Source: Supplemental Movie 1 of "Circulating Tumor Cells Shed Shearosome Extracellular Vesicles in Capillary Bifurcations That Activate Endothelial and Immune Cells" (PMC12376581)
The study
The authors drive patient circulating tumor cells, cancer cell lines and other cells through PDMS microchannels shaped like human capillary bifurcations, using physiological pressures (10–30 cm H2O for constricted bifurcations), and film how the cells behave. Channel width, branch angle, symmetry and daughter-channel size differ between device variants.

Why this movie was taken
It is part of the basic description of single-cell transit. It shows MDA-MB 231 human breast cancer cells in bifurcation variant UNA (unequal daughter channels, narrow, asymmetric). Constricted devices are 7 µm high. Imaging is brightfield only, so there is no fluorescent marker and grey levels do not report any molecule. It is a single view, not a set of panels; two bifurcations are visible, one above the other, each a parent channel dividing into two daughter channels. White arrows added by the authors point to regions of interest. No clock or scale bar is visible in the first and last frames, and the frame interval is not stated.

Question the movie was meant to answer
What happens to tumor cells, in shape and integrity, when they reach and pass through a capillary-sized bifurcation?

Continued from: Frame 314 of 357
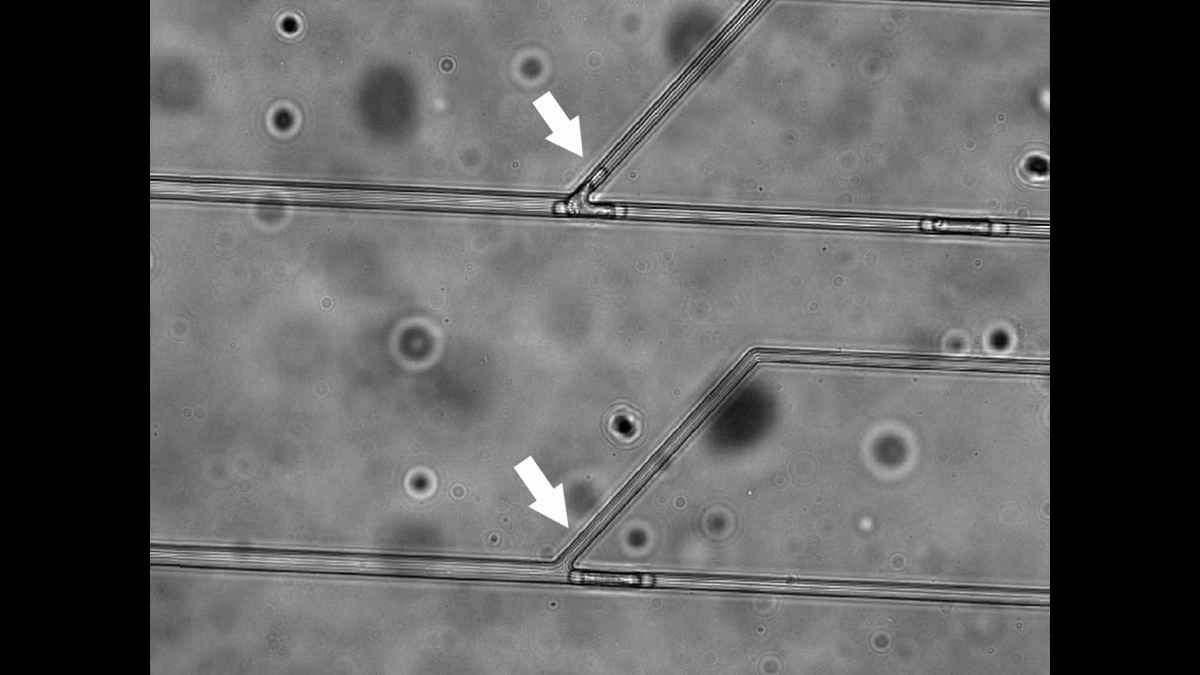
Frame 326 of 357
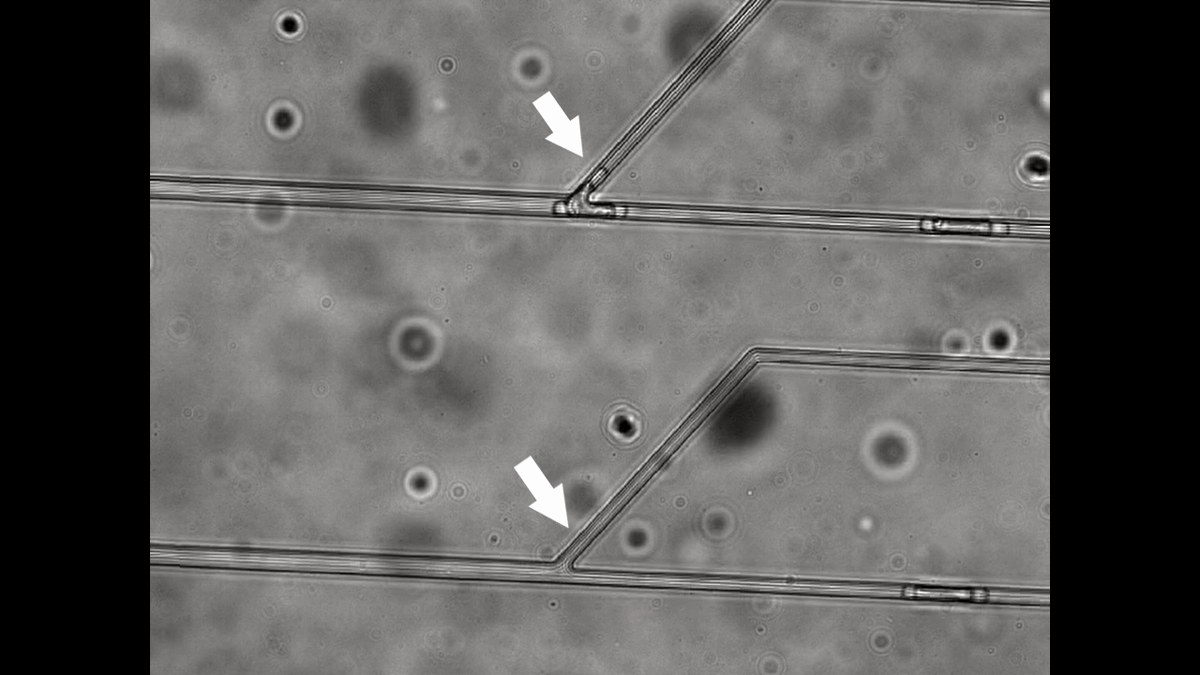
The fourth tumor cell now runs down the straight daughter as a single plug, covering about 0.7, then 1.0, then 1.9 of its own lengths. Its length, granular middle and both clear caps hardly change, so it speeds up without further elongation, and the loss of its oblique tip has left no visible leak or collapse. Drag is probably falling as medium thickens a film along the walls, or the cell is settling into a better fit, although uneven image refreshes rule out true speeds.

The first cell's steps grew similarly in this same channel. I earlier credited its speed to a looser fit or weaker adhesion; repetition by a different cell makes features of this branch, such as local width or pressure drop, at least as likely. The lower fork is open again, with no visible fragment.

The third cell still straddles the upper fork with both arms held, and the second does not visibly move, so their deadlock persists while pressure still drives transport in the neighboring bifurcation.

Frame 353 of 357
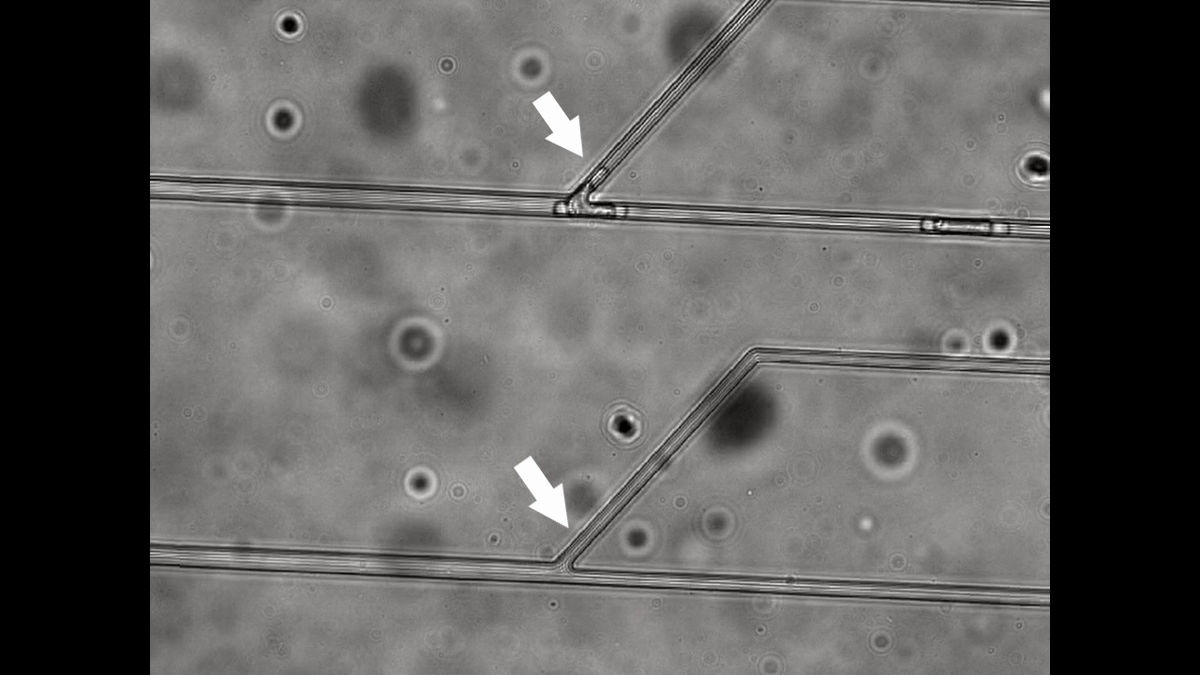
The fourth tumor cell has left the visible straight daughter as a single plug. It keeps its shape and clear caps until its last appearance, then is gone at the next image change. To disappear it must have covered at least about 1.6 of its lengths, which fits its previous step of nearly two but does not show further acceleration. The lower fork and both its daughters are clear again; the piece it shed earlier has long been swept on.

The third cell still straddles the upper fork and the second cell does not visibly move. Its oblique arm still ends in a clear segment beyond a narrow granular waist, the form the other arms took before they lost their tips, but no tip has detached here. The fourth cell's exit brings no visible response, so local resistance probably sets this deadlock: the dividing wall, the third cell's cortex or nucleus, and the second cell downstream.

Three of the four cells have now given up their oblique arm and gone on through the straight daughter. One was seen to leave a piece behind in the other branch and two probably did; the third cell's outcome remains unresolved.

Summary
Pressure drives MDA-MB 231 cells, typically wider than these 7 µm-high channels, through bare-walled forks with unequal daughters. The frame interval is unstated and images refresh only about every five frames, so times are frame numbers. Each cell arrives fast, splits around the dividing wall into two arms, then creeps, as expected if cortex and nucleus yield quickly and then resist. In three cells the oblique arm, in the narrower-looking daughter, forms a clear tip beyond a waist, stretches and loses that tip abruptly. The remaining stub then comes off the wall and the body leaves through the straight daughter.

At the lower fork, the first cell straddles by frame 24, loses its oblique tip at 62, is free by 73 and gone by 94. The fourth arrives by 240, sheds a piece at 289, is free by 310 and gone by 332. At the upper fork, the second cell arrives by 56, pushes out a long clear tip at 99, loses it at 105 and is free by 116, but nearly stalls downstream from about 148. The third straddles behind it from 159 and is still there at the end. Their joint slowing suggests hydraulic coupling. Released cells travel as plugs of nearly constant length with clear caps at both ends.

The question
The movie shows that cells deform strongly and that transit can cost them part of their body. Cells become elongated plugs and stretch into both daughters (24, 62, 159, 240). In the fourth cell a detached piece is seen in the oblique daughter, nearly two cell lengths from the fork, for a single image (289–292), just as the arm is cut back to a stub. The first and second cells lose similar clear tips in one image step (62, 105), with little matching gain elsewhere and a drop of roughly a tenth in visible area. Shedding is therefore probable for them too, although no free piece is caught.

The study's fluorescent companion movie of this cell line in the same bifurcation type shows the same sequence, with a cytoplasm-labelled tip leaving along the oblique daughter while the nucleus enters the straight one. The authors call such pieces large extracellular vesicles. Here brightfield cannot show membrane, content or nucleus. The main bodies stay continuous and show no lysis in view, which suggests resealing, but survival and shape recovery are not tested. The third cell's outcome is unresolved.

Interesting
1. Shedding seems to follow a waist: a clear tip inflates past a granular neck, surges, and is gone at the next image. Confidence is high that the fourth cell lost a piece, moderate for the first two. Flow in the narrow daughter may pull the tip off while the nucleus-containing body is held by the other branch. Test with faster imaging and membrane, actin and nuclear markers, and by changing cortical tension with myosin II inhibition.

2. A cell downstream may prolong the next cell's straddle. Only the third cell had a cell ahead in its straight daughter, and only it failed to release or lose its tip, though its arm has the same waisted form. Confidence is low to moderate: one case, and size or stiffness could explain it. Test by tracking beads and comparing matched cells with and without a blocked daughter.

3. All three resolved straddles sent the main body into the straight daughter. In similar devices single cells prefer the larger, lower-resistance daughter, and symmetry of the branch matters little [PMC13197843]. Confidence is moderate for the bias, low for the role of nuclear position. Test with equal-width daughters, lamin A/C depletion and nuclear labeling.

